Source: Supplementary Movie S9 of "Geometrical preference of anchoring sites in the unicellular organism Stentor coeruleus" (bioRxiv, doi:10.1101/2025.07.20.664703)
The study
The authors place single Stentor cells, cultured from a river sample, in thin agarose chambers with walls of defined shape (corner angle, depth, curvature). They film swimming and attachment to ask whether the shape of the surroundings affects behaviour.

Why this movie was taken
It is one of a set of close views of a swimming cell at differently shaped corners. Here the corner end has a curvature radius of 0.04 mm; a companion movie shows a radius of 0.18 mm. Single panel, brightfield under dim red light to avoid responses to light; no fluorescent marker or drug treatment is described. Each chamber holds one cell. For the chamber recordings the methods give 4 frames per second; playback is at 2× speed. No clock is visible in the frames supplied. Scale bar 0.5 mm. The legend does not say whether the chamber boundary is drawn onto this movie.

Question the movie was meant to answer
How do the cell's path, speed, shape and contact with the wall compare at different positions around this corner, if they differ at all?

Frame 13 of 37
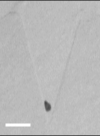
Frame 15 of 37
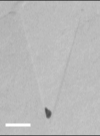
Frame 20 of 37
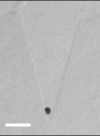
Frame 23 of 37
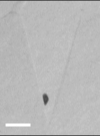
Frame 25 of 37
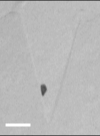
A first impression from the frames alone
The side of the body's bulge shows the reversal was a flip through the chamber depth, not an in-plane U-turn. Seen: going in (13-19) the bulge is on the flank facing the second wall and the taper points to the open chamber. Coming out (22-26) the taper points to the tip, but the bulge is still on the flank facing the second wall. Geometry: an in-plane half turn without roll would carry the bulge to the first-wall side. A head-over-heels pitch through the viewing axis keeps it on the same side. This supports the out-of-plane flip independently of the short, dark outline at 20. It also implies that the cell is then seen from its opposite face, and that the local depth allows a roughly 0.2 mm body to pass nearly end-on. Inference: an in-plane turn plus a half roll would give the same result, but the round outline at 20 makes that less likely.

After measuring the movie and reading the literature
Stentor tips through chamber depth at a corner
In this one event a wall-following Stentor at the tip of a narrow corner most likely reversed by tipping through the 0.3 mm depth of its chamber; its bulge does stay on the same side, but that is not proof, because the bulge swaps sides in another such flip and also without any reversal earlier in this movie.

What could not be tested comes first: there is no side view and no oral landmark through the turn, so the route of this single reversal is inferred. The only control for the bulge argument in an end-on flip came out against it.

A Stentor following the left wall of a sharp corner stalls at the tip for about 1.5 s and leaves along the same wall. The first reader noted that its bulge faces the second wall going in and coming out, and argued that this by itself shows a flip through the depth.

The observation holds. A shape moment gives the same bulge side in 7 of 7 frames (13-19) and 5 of 5 (22-26), at four thresholds, while the taper reverses. Shading is unlikely: the sign is opposite in frames 1-7 and after the turn in S8.

The conclusion, an out-of-plane turn, is probably right (0.85), for the reason treated as secondary. At frame 20 the outline is a third shorter, no wider, and 47% denser at its peak; full length is back by frame 22. In S8 the cell turns in the plane over 2 s, long axis visible, without darkening. End-on reversals occur in 3 of 5 other movies: S7, S11 and S3. Chambers are 0.3 mm thick, room for a 0.23 mm cell to stand upright.

The bulge argument does not stand alone, because it assumes no roll. In this movie the bulge crosses flanks at frames 7-8 during straight swimming. Of 2 scoreable end-on flips it stayed in 1 (S9) and swapped in 1 (S7), where the rule would have said in-plane turn.

Measurements against the reading: integrated optical density drops 16-18% at the end-on frames, where tilt should conserve it; S8 shortens in one frame without flipping; a cell in S3 stays short at a corner for 16 frames. Contraction keeps about 0.1.

Nor is the flip special to sharp tips: in S3 it happens beside a gently curved wall.

The paper prints the sequence (Fig. S10B; Fig. S9C) without naming a flip in what I read; Fig. 6 and Fig. S3 were not opened. It says wall-followers do not rotate about their swimming direction; the crossing at frames 7-8 questions that only weakly (n = 1, 6 px width). The nearest opened paper, the Paramecium somersault, reverses by bending. What is left is modest: a description of a turn in three dimensions in a chamber called quasi-2D, and a caution that speeds and lengths measured in the plane include foreshortened frames.

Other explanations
(1) In-plane U-turn plus half roll: also keeps the bulge side, and roll is not far-fetched (S9 frames 7-8). Against: short dark frame 20, no frame with a transverse axis, and about 180 deg in roughly 0.5 s against 2 s in S8. About 0.05. (2) Contraction to a ball then re-extension, or swimming out backwards with a reshaped body: an equal-volume ball should be wider than the side view; S9 width did not rise, and in S7 projected area (216 px) is below an equal-volume sphere (about 290 px, my calculation). Full length returns in 0.5 s, whereas the contraction in Fig. 3A lasts minutes. No oral landmark rules it out in S9, and the loss of integrated OD is unexplained. About 0.1. (3) Fixed shading making one flank look fuller: disfavoured by opposite signs in frames 1-7 and after the S8 turn. (4) Splice or missing frame: Fig. S10B prints the same sequence at 0.5 s steps and centroid steps stay <=9.1 px/frame.

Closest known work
Nearest opened: PMC4541324, Paramecium somersault (passages by keyword): a confined ciliate reverses in a channel narrower than its length by bending its body; here no bending is resolved and free depth is used. PMC9663998, same group (passages by keyword): Stentor in 0.2-0.3 mm chambers, droplet shape near structures; no flip in the passages returned. Not opened, search abstract only: PMC5832702, Tetrahymena escaping a dead end between plates; PMC4052044, Paramecium retreating backward from a dead-ended capillary. Left as new: only the description of an end-on reversal in wall-following Stentor, whose images the source already prints.

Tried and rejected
Bulge side as a stand-alone test of flip versus U-turn: rejected; wrong in S7, and the bulge moves without a turn in S9 frames 7-8. Flip as something only sharp tips cause: rejected; S3 frames 219-225 show an end-on reversal beside an open curved wall. Integrated OD to separate contraction from tilt: both predict conservation, but it fell 16-18% in S9 and S7, unexplained. Shortness alone as a marker of end-on view: rejected; S3 frames 147-162 are short without reversal then. Bulge side in S3 and S11: not scoreable. Literature searches gave no such Stentor flip; limited to open PMC titles and abstracts.

